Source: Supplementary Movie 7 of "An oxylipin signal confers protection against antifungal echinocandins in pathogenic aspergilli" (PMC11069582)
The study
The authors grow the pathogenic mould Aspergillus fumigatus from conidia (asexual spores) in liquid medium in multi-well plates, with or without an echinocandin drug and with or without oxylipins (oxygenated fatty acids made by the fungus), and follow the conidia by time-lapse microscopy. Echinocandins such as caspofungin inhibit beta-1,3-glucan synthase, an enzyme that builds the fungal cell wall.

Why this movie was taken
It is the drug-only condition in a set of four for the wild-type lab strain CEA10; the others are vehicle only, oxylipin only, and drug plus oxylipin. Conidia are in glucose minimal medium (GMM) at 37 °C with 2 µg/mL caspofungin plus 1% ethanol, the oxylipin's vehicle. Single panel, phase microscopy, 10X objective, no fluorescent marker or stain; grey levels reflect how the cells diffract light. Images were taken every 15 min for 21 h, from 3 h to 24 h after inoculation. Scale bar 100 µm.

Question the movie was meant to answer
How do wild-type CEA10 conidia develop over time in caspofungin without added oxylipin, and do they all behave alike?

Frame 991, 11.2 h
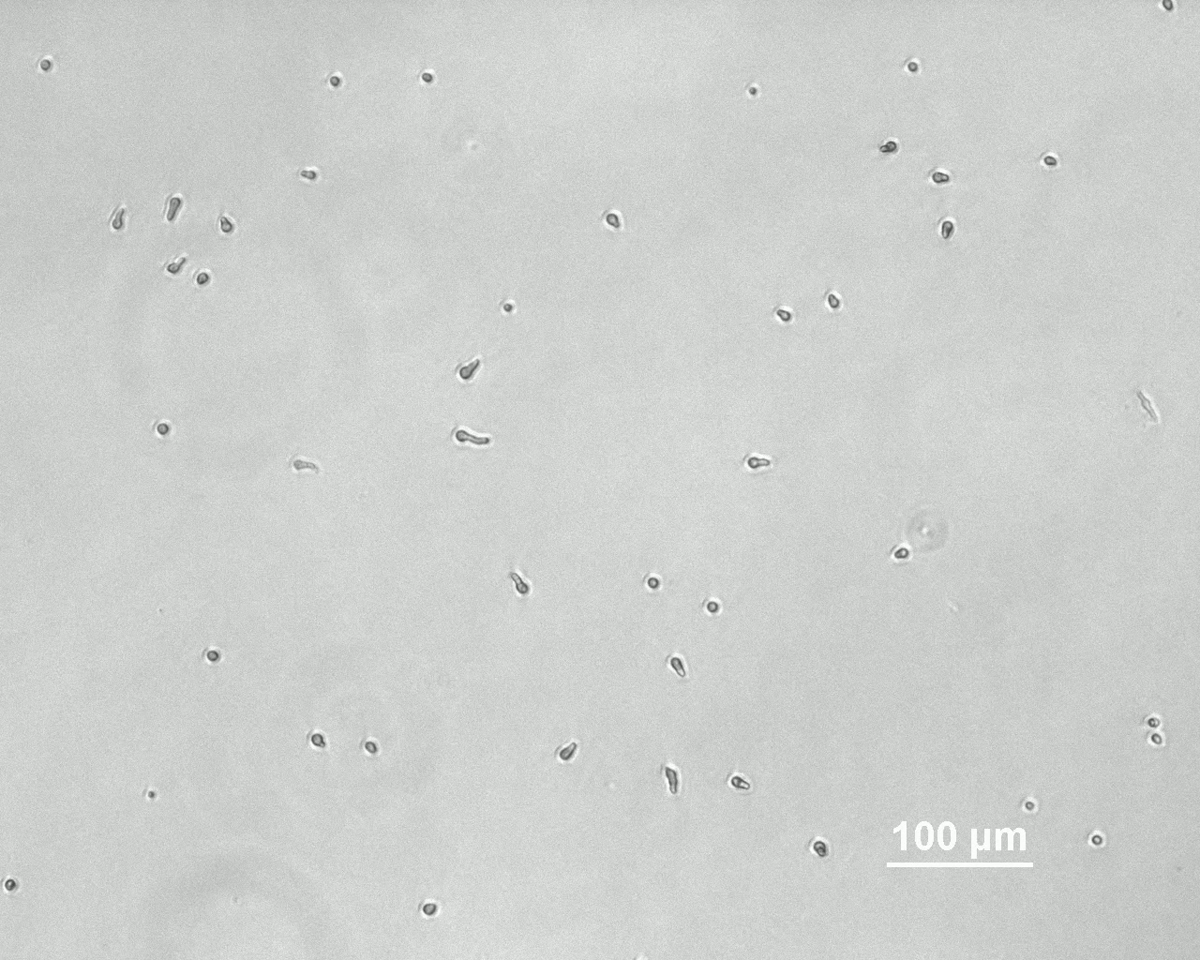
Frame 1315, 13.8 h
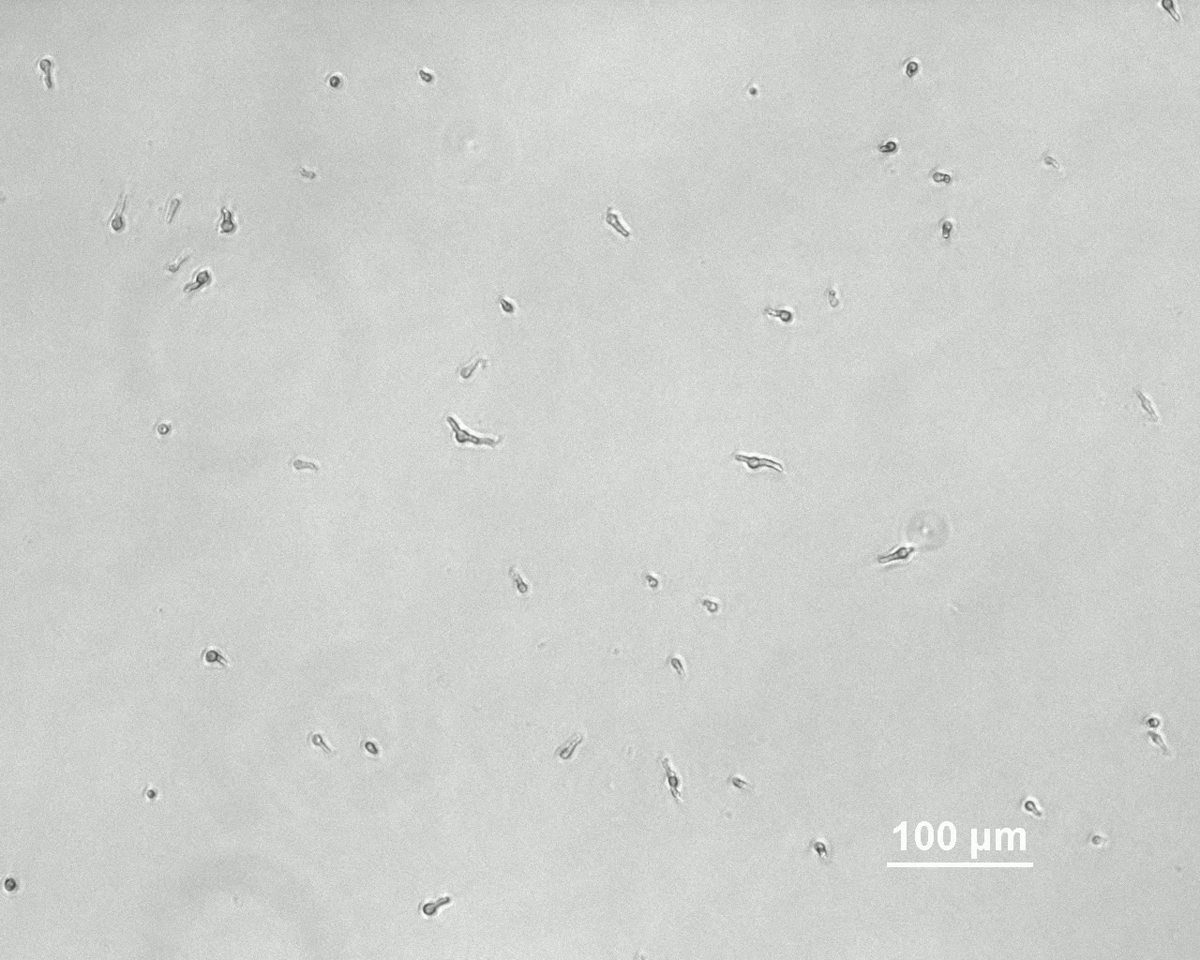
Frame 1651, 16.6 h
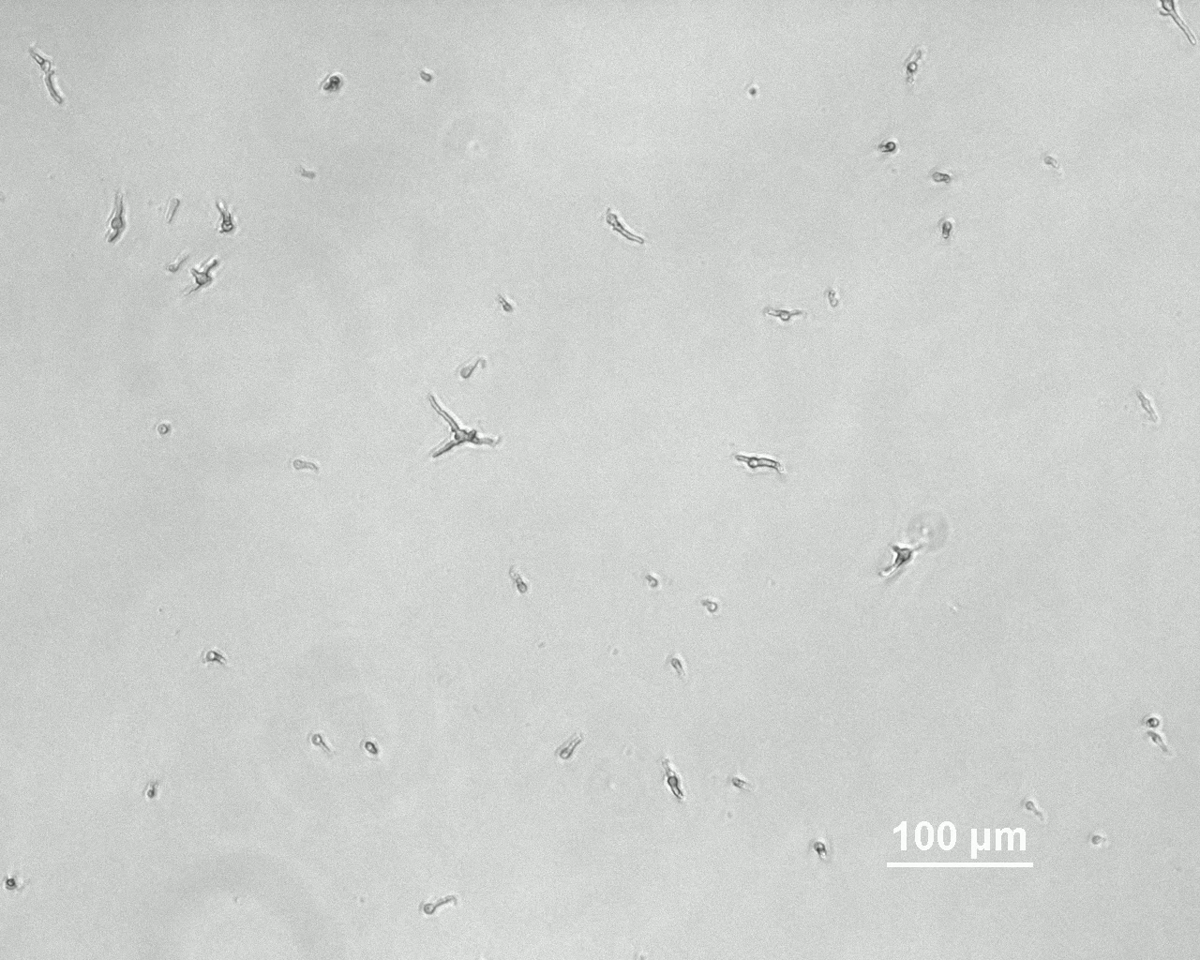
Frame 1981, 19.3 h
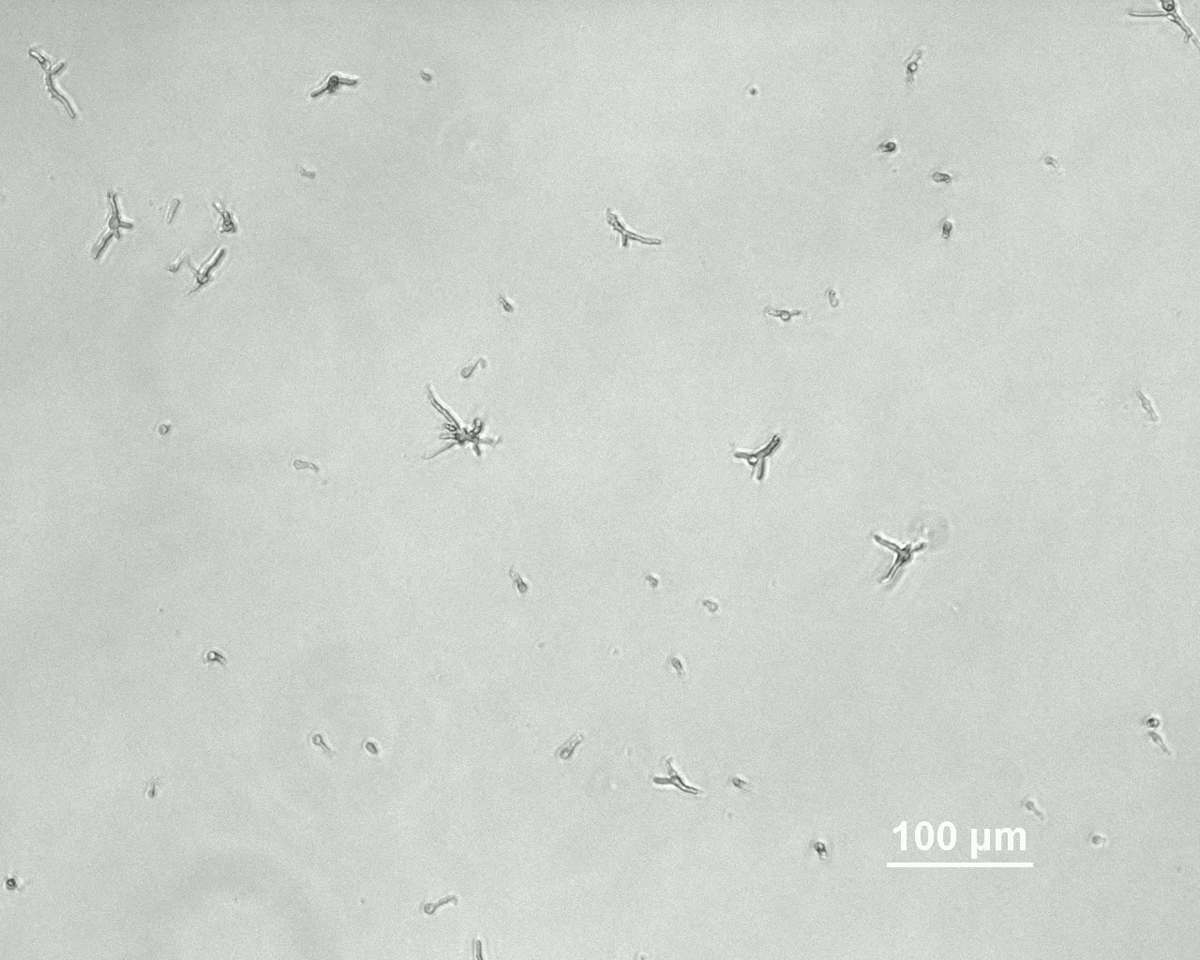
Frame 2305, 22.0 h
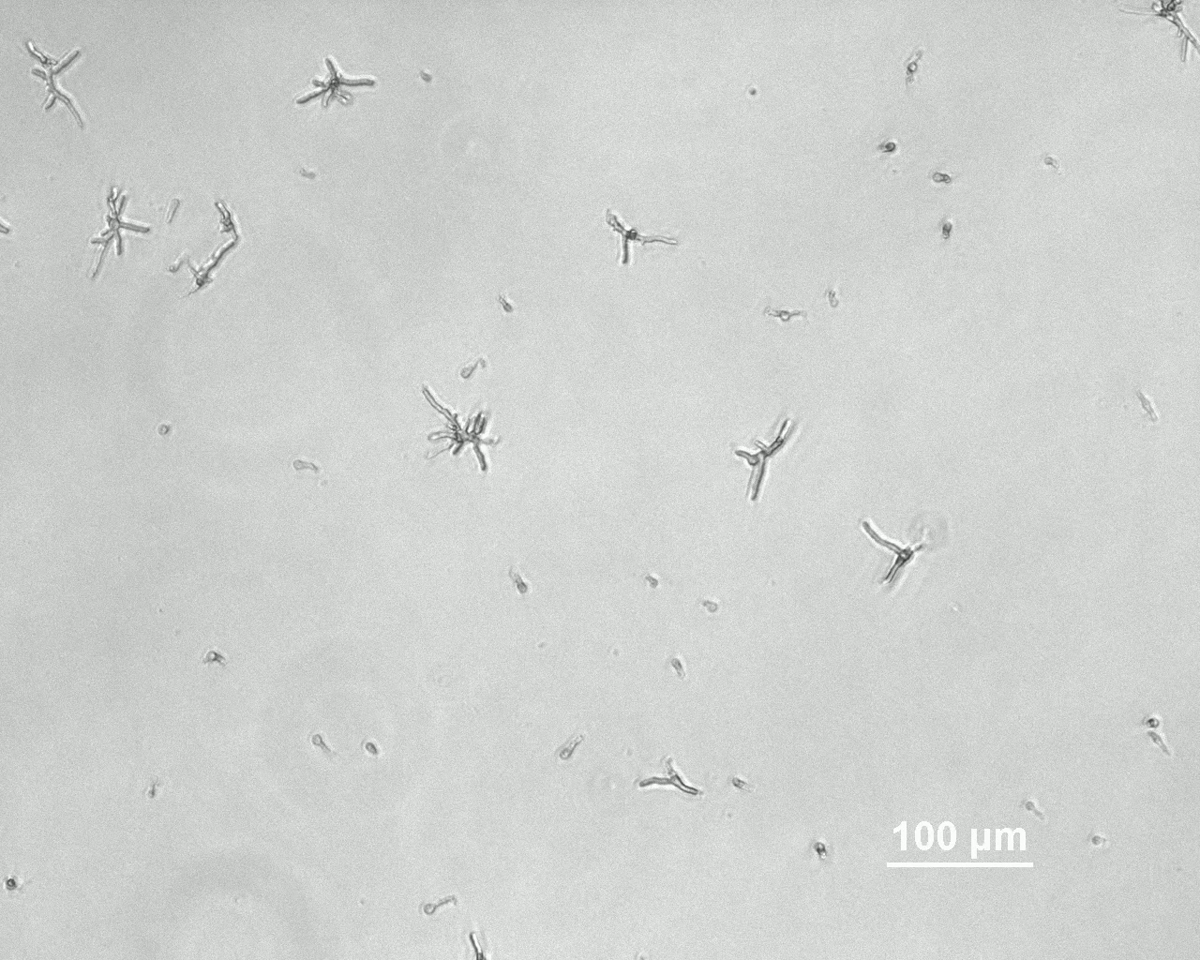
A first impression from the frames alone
Emptied tubes become dark again from the intact side. The left germling loses contrast along its first tube at 12.7 h with the body still dark. Dark contents then advance from the body along the same tube, and the tube is dark again by about 17.4-18 h while a second tube grows opposite. In the largest colony, the upper arm pales beyond a sharp boundary at 17.7 h, refills after 18.5 h and is dark to its tip by about 20 h. A dead compartment may therefore be reused as a guide or sleeve. Established knowledge: regrowth inside emptied hyphae has been reported for this species in caspofungin. Unresolved here is whether a new hypha grows inside the old wall, a new hypha runs beside it, or the old compartment reseals. Early germlings regrowing this way would also imply very early septation or plugging.

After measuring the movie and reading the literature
Burst fungal tubes are refilled by new growth
When an antifungal drug bursts a tube of this mould, the surviving part next door sometimes refills the emptied tube along the same track within about two to five hours, a survival habit already described in print.

In caspofungin, young A. fumigatus tubes burst and leave a pale outline. The first reader saw two outlines become dark again from their intact side. That is correct, and not universal: of nine burst tubes on survivors that I could judge in this movie, four refill and five stay empty as far as viewed. The count is by eye and incomplete.

No test available here shows a new wall, a septum or a plug; the mechanism is inferred.

In the left germling the tube is dark at 12.50 h and an outline at 12.75 h, while the spore body stays dark. Dark material enters the outline from about 13.5-14 h and fills it by 17-17.5 h; a second tube grows opposite. In the largest colony the upper arm pales between 17.50 and 17.75 h beyond a sharp boundary and is dark to its tip by about 20.5 h. Darkness goes 34.5, 12.9, 34.9 in the first and 27.5, 12.0, 31.5 in the second. Refill time rises with distance from the intact side (rho 0.97 and 0.96). Two measured ghosts stay pale, against a general focus or lighting cause.

The colony arm looks like tip growth: about 10 um/h, against 8.5 um/h at first, within the same two edges. The left tube is less clean: its fit is slower than first growth (2.7 against 7.6 um/h), and 7 of 18 positions darken in one image at 17.0 h. The third case rests on 9 positions, the fourth is weakly directional (0.65) and partial. In the Af293 drug movie two of five enlarged ghosts are refilled along a branched outline, while one is bypassed with its ghost still visible. No clear case was seen among the hits viewed in the CEA10 oxylipin and vehicle movies.

I favour intrahyphal regrowth (0.65 colony, 0.55 left germling). The chief rival is resuscitation, where the burst compartment reseals and refills, published for this species and drug. A shared track is seen; a benefit from it is not.

The source paper states the process as cited background and does not mark it in Fig. 2. PMC12884456 and PMC4576100 report it directly, the former including growth back into a spore-bearing compartment. The observation is real and ordinary; what is left is a label-free example in very young germlings.

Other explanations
1. Resuscitation: the burst compartment reseals and refills without a new tip; published for this species and drug, 45 min to 9 h (PMC12884456). For: time range, same edges, and the near-simultaneous darkening of the outer left tube at 17.0 h. Against: first darkening begins at the intact side; the colony front proceeds at tip-growth speed. About 0.25 for the colony arm, 0.35 for the left germling; open for (675,790).
2. New hypha beside or above the ghost. It does occur in Movie 3 near (770,730), with the ghost still visible. Against in the two named tubes: no separate ghost remains; in the colony arm edges coincide. About 0.05.
3. Focus, tilt or illumination. Against: two measured ghosts in the same images stay pale. The left tube swings sideways from 17.75 h, so a tilt contribution to its late darkening cannot be excluded; as the whole explanation below 0.02.
4. Vacuolation and recovery of a living tube rather than lysis. Phase contrast cannot prove rupture. Against: abrupt loss, as in tubes that never recover. About 0.03.

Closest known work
Nearest: PMC12884456 (opened): live imaging of A. fumigatus hyphae in caspofungin. Intrahyphal growth from the apical septum inside the lysed compartment and past the lysis site; retrograde growth back into the compartment with the mother spore; and "resuscitative" refilling in 33 of 81 lysed tips. Same: both main explanations here. Differs: drug perfused onto hyphae, fluorescent cytosol, microfluidics; aseptate germlings did not recover. Left as new: at most, label-free examples in young germlings exposed from the spore stage, and refilling of branched ghosts.
PMC4576100 (opened): caspofungin-induced intrahyphal hyphae within lysed hyphae, microfluidics and chitin stain; spores pregrown 2 or 6 h before drug.
PMC3334906 (opened): lysed tips did not extend beyond debris within hours; growth came from less damaged cells; no refilling shown in the passages read.
PMC13321839 (opened): same group's follow-up; passages read concern germling survival.
PMC5610538 (could not be opened; title seen): regenerative intrahyphal growth coupled with tip lysis.
PMC8376064, PMC8809332 (search openings only): septation and survival under echinocandin or wall stress.

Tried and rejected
First colony path lay off the tube and was redrawn. Three blind crops missed other cases. A one-threshold front tracker jumped at local gaps in all four refilled tubes; it was replaced by time of half recovery at each position, a choice made after seeing the first result. An automatic drop-and-recover detector gave 6 recoveries among 42 drops in Movie 7, including the left, colony and (675,790) cases but not listing (768,464), and 20 among 186 drops in the vehicle control, from hyphal motion; its counts were not used as rates. Possible arrest of the regrown colony arm at the old tip was not pursued: n is 1 and the arm shifts sideways.

